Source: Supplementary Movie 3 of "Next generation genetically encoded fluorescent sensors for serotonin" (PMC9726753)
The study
The authors build genetically encoded serotonin (5-HT) sensors by replacing the third intracellular loop of the human 5-HT1A receptor with circularly permuted GFP, make variants with mutations in the serotonin binding pocket, and test them in cultured cells, brain slices and mice.

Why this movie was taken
It is part of a set testing one binding-pocket variant (D116N) at different serotonin doses. Human embryonic kidney (HEK) cells transfected with the variant are filmed by widefield fluorescence in a single panel. Green is the sensor itself; its brightness is the readout of serotonin binding. 5-HT at 1 µM is applied once to the bath; the label "5-HT" in the frames marks the application. The supplement states acquisition at 1 frame per second with fast playback; the movie has 114 frames. It also gives a real time of 5 s, which does not fit, so the total duration is uncertain. No clock is printed. Scale bar 10 µm.

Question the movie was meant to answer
Does the green fluorescence of cells carrying this variant change when 1 µM serotonin is applied, and if so how and where?

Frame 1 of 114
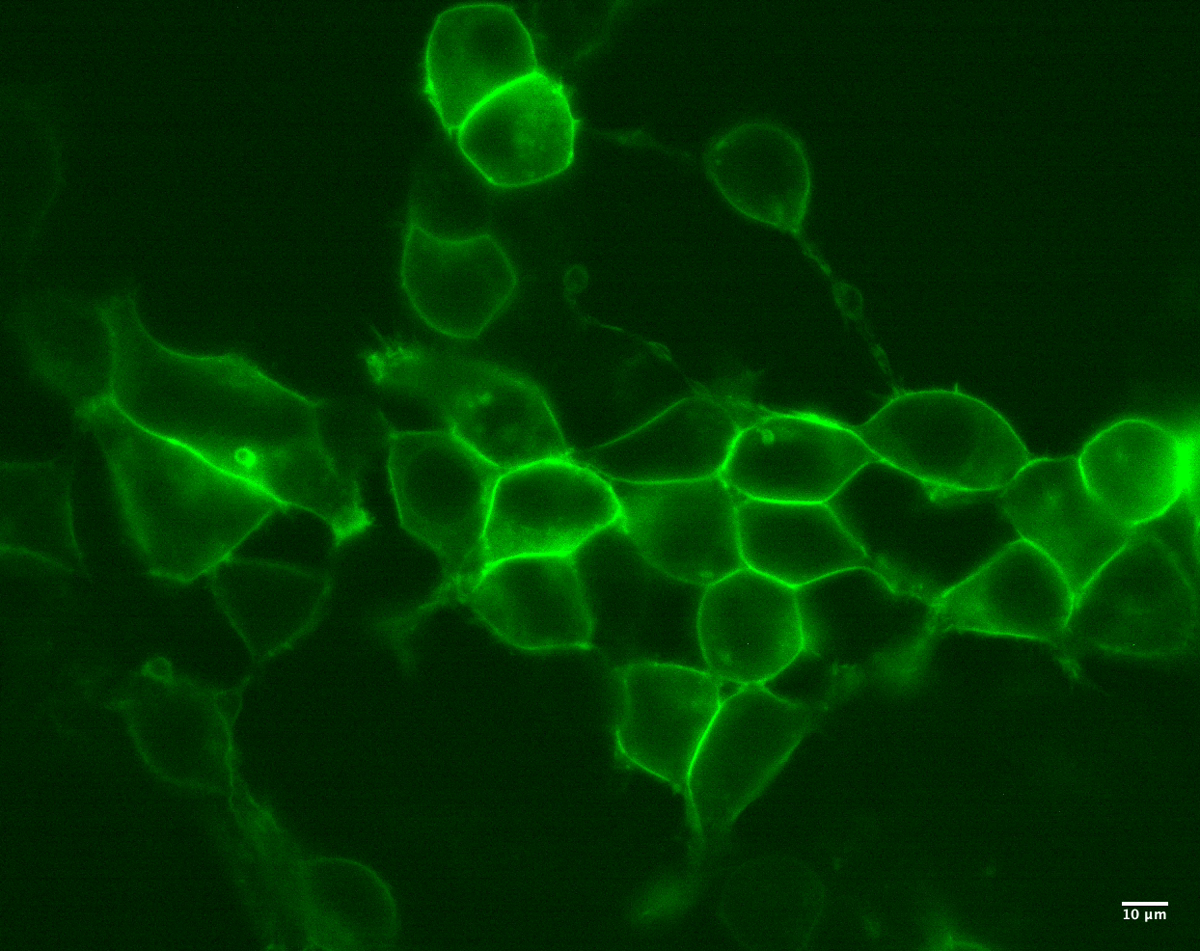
These HEK cells carry a serotonin sensor in their plasma membrane: a human 5-HT1A receptor whose third intracellular loop is replaced by circularly permuted GFP. Serotonin enters a pocket among the transmembrane helices from outside; the helices shift, and the GFP at the cytoplasmic face changes brightness as the surroundings of its chromophore change. In aminergic receptors, Asp116 normally pairs its negative charge with serotonin's protonated amine. D116N removes that charge, so binding should weaken, and the 1 µM dose tests whether enough remains to produce a signal.

No 5-HT label is present, so this is the unstimulated baseline. The sensor already glows without ligand, leaving room for either dimming or brightening. Most cells have delivered it to the surface, where it traces their outlines, fine spikes and the thin beaded process linking two cells. Contacts look brightest, probably because two labelled membranes lie together there. Fainter interior signal and a few small rings suggest sensor in secretory or endocytic compartments, although widefield blur from membrane above and below contributes. Bath serotonin should reach the surface pool first. Expression varies widely between cells, as expected after transfection, so each cell must be compared with its own baseline.

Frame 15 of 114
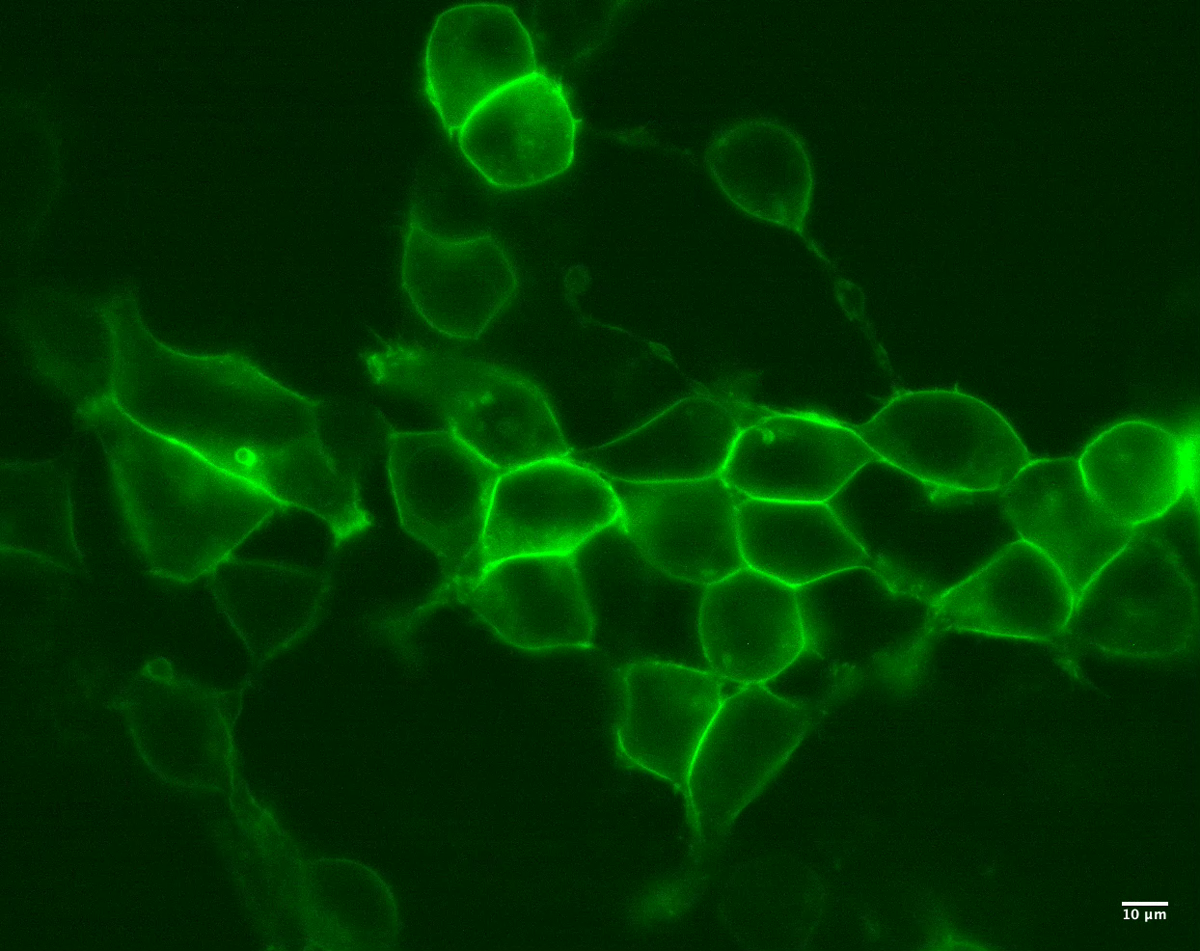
The sensor is still unliganded, because no 5-HT label has appeared, yet its signal has already begun a slow decline. Membrane fluorescence falls by about 3% over these frames, too little to notice by eye, and it does so in weakly and strongly expressing cells and in outlines and interiors alike. Without added ligand, a fade shared by every compartment is most simply photobleaching of the GFP; net loss of receptor from the surface would not be expected to dim the interior as well. The baseline therefore slopes, and a serotonin response would have to appear as a faster, shared drop on top of it.

The cells keep their shapes and contacts, and the beaded process between two cells persists. The slight softening of some spikes and small rings is probably a small focus shift, with no sign of sensor moving between the surface and internal compartments. The fade says nothing yet about whether D116N still binds serotonin.

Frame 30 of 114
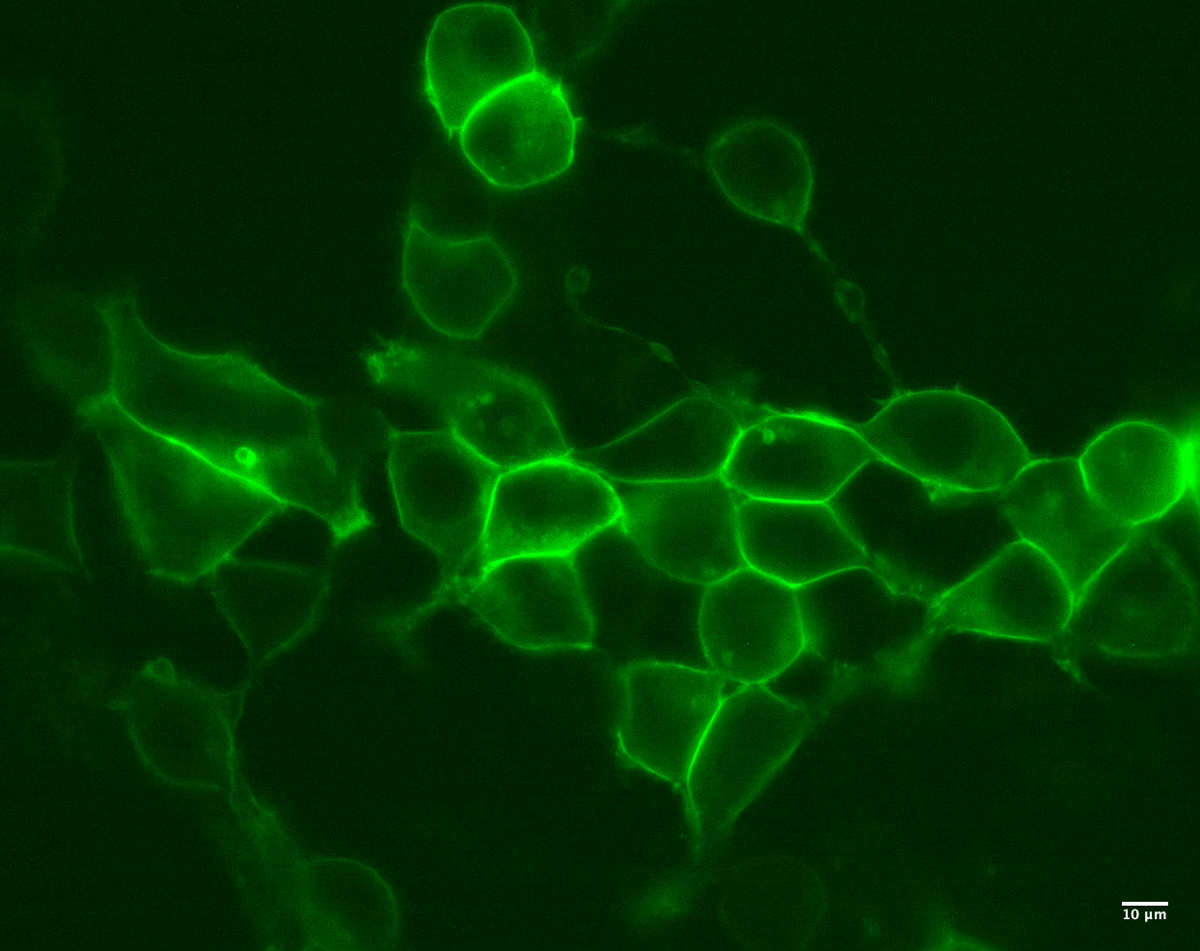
The sensor is still reporting its unliganded state, and the slow fade continues: membrane fluorescence is now about 4% below its starting level, with no 5-HT label yet. Strongly and weakly expressing cells keep their ranking because all lose a similar fraction, as expected if illumination bleaches each GFP with the same probability. The loss runs at a little over 0.1% per frame, far slower than a ligand-driven change would need to be to stand out.

Other differences are local. In the strongly expressing cell of the isolated pair, the small interior spots change position and sharpness, while fine speckle along the lower part of the bright cell in the central cluster becomes somewhat clearer. Sensor-bearing vesicles or small membrane folds moving through the focal plane could do this, but so could a slight focus drift, and neither involves ligand binding. The cells hold their contacts and the thin beaded process stays intact, so changes in cell shape are not altering the membrane signal much before serotonin arrives.

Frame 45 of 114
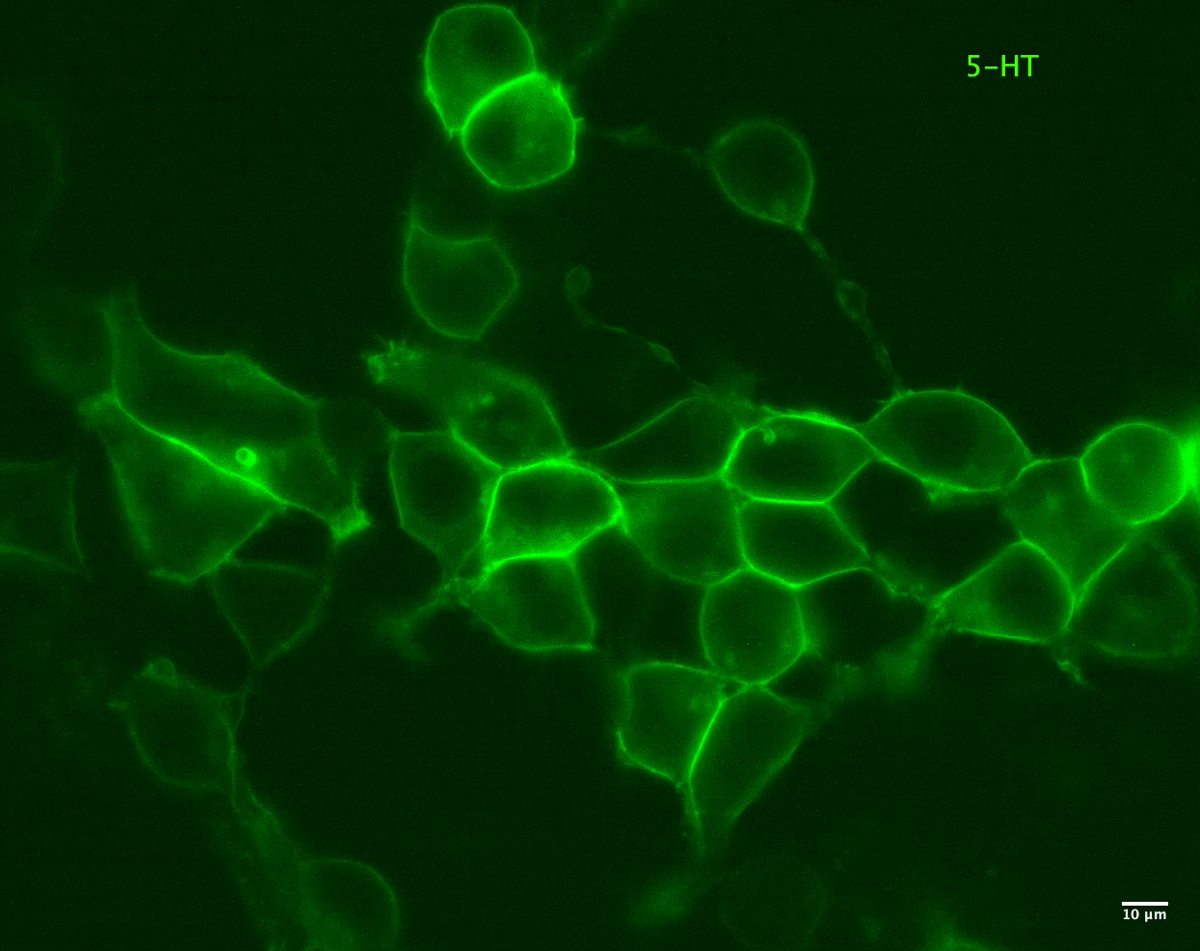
The sensor has now been given serotonin, but it shows no response tied to the application. The 5-HT label appears at frame 40, and over the next frames outlines, contacts and interiors change by no more than about 1%, in line with the slope before it. A slightly steeper loss of 2 to 3% comes at about frames 31 to 37, before the label, and then levels off, so it is not a convincing serotonin effect.

The parent sensor in this study dims with serotonin, so a well-occupied surface pool should soon darken in many cells together. The absence of a new drop fits a D116N pocket that holds the amine too weakly for 1 µM to occupy many receptors. However, serotonin may still be mixing into the bath, so later frames must separate delay from weak binding. The interior spots in the isolated pair still shift slightly, as they did before serotonin, so they are not evidence of receptor internalisation.

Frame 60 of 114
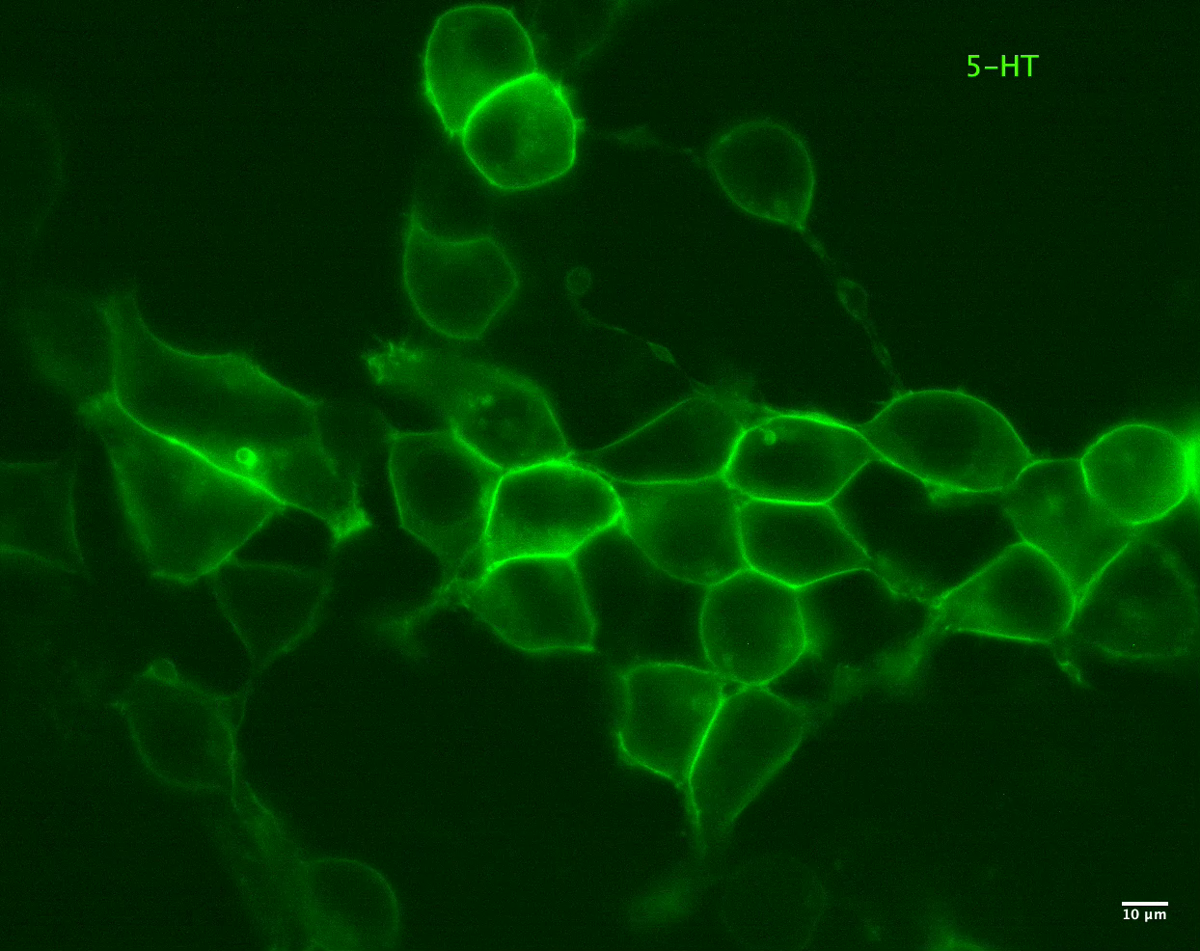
The D116N sensor still shows no serotonin response 20 frames after the label. Membrane fluorescence is about 9% below its starting level, but it has fallen no faster since the label than before it, and interiors have lost almost as large a fraction as membranes. That is the behaviour of bleaching, whereas serotonin in the bath should act first on the surface pool.

Slow mixing is becoming a weak explanation. In this study's companion recording of the same variant with 200 µM serotonin, the drop starts within a frame or two of the label and membranes have lost about half their signal 20 frames later. That also shows that the D116N receptor can still bind serotonin and pass the helix movement on to the GFP. Poor occupancy at 1 µM is therefore more likely than a silent sensor: with a dissociation constant of tens of micromolar, 1 µM would fill only a few percent of receptors at most.

The sensor also stays at the surface, with no new vesicles spreading through the cells. The rounded cell at the edge of the cluster has drawn its free edge inward by nearly 1 µm since the start, a movement that began before serotonin and is not shared.

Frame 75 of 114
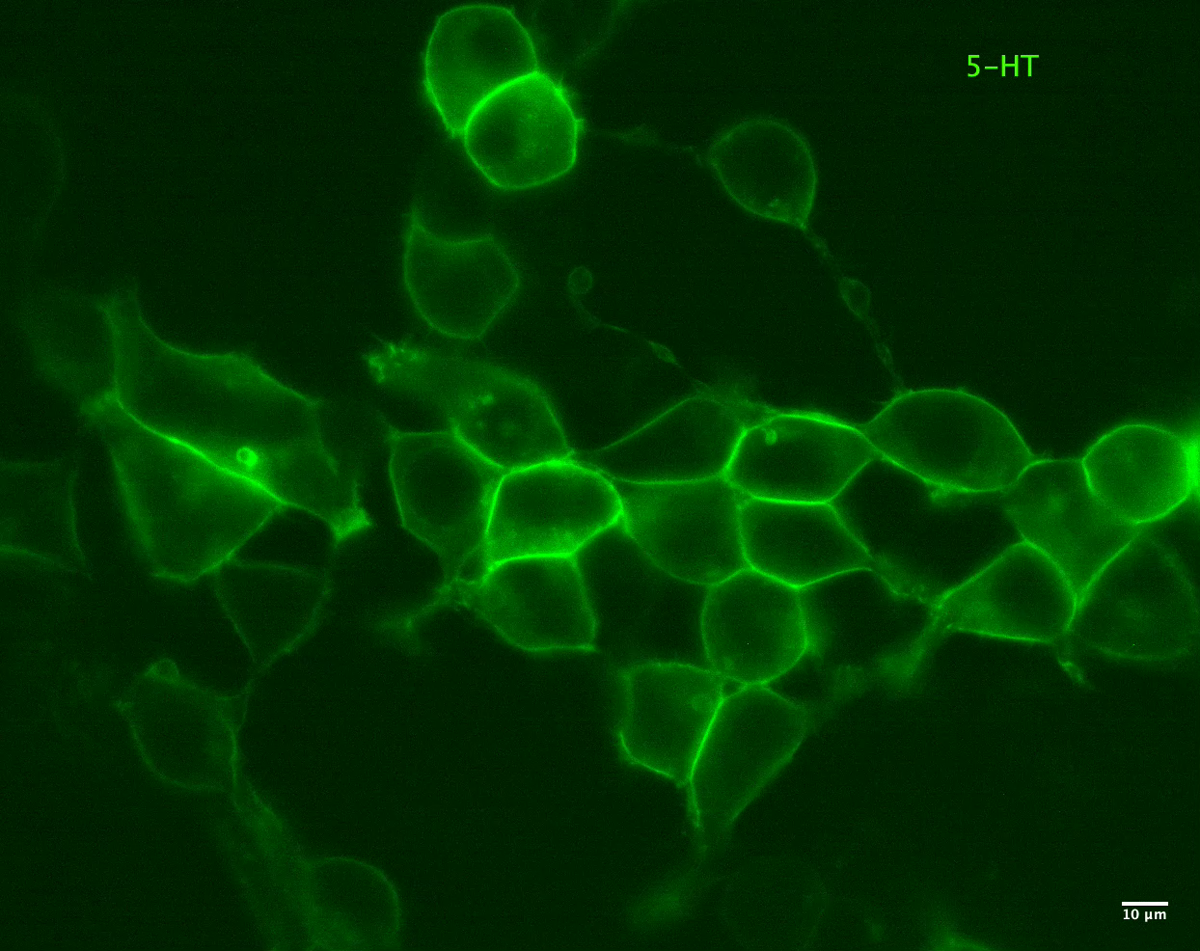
The D116N sensor remains in its resting state 35 frames after the serotonin label. Only the slow fade continues: membranes are about 10% below their starting level, interiors have lost a similar fraction, and the rate is no higher than before serotonin. Exposed membranes of isolated cells and contacts packed within the cluster behave alike, although serotonin should reach them at different times, so access to buried membrane is unlikely to be hiding a response. Weak occupancy of the altered pocket is still the likeliest reading, but without a responsive sensor in the same bath, the movie alone cannot prove that 1 µM reached the cells.

The cells also keep their surface sensor. That says little about binding: the third intracellular loop takes part in effector coupling of such receptors, and replacing it with GFP probably blunts signalling and perhaps internalisation, even in receptors that do bind serotonin. The rounded cell's free edge continues its slow inward creep.

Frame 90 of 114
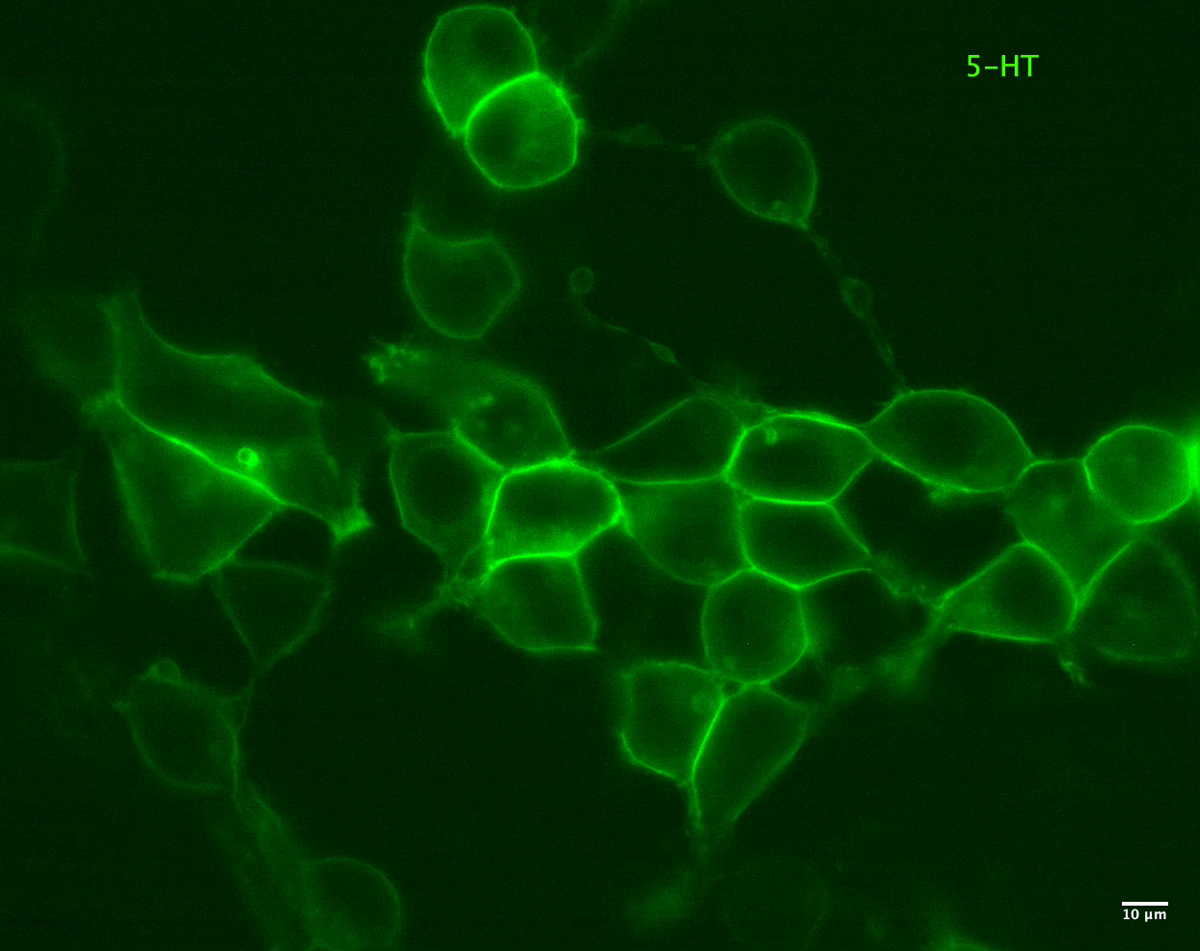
The D116N sensor remains in its resting state 50 frames after the serotonin label. The slow fade goes on in outlines, contacts and interiors together and is now weaker per frame than before serotonin; membranes stand about 12% below their starting level. A decelerating loss is what bleaching of a limited fluorophore pool produces. The rounded cell at the cluster's edge follows the same trend inside, where its haze dims further as its very bright neighbour fades, and its free edge keeps moving slowly inward.

The sensor's continued presence at the surface matters: cells usually retain badly misfolded receptors in the ER, so D116N has probably folded well enough to be exported. That makes weakened serotonin binding more likely than a failure to meet the ligand. The signal also gives a useful measure of non-specific loss: the parent sensor loses roughly 40% in its own recording at 800 nM, far more than bleaching or bath disturbance removes here.

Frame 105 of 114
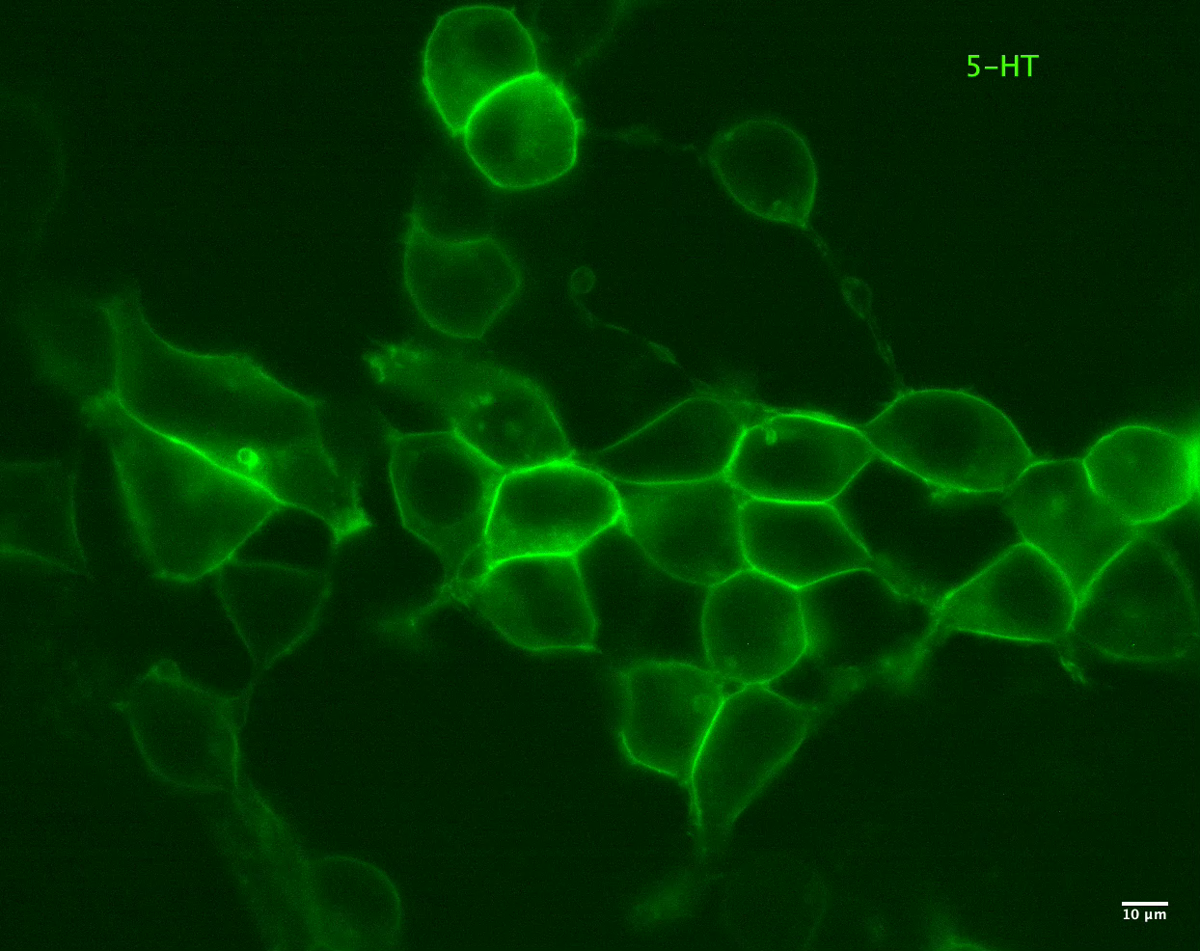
The D116N sensor still reports its resting state 65 frames after the serotonin label. Surface membrane and contacts keep fading slowly and together, in strongly and weakly expressing cells, and no late drop interrupts the slope. A delayed onset has become an unlikely explanation. The accumulated fade, 13 to 14% of the starting signal, is large enough to matter: read as a simple before-and-after comparison, it would look like a modest serotonin response.

The rounded cell at the cluster's edge has a soft stretch along its contact with its neighbour, as it did before serotonin, while the rest of its outline stays sharp. This is probably membrane tilted out of focus, because bound ligand should not be confined to one short stretch.

The remaining distinction is between a pocket that is nearly empty at 1 µM and one that is partly filled but hidden under the fade. The same variant dims strongly at 200 µM, so the sensor is not silent; any response here must be no more than about 1%.

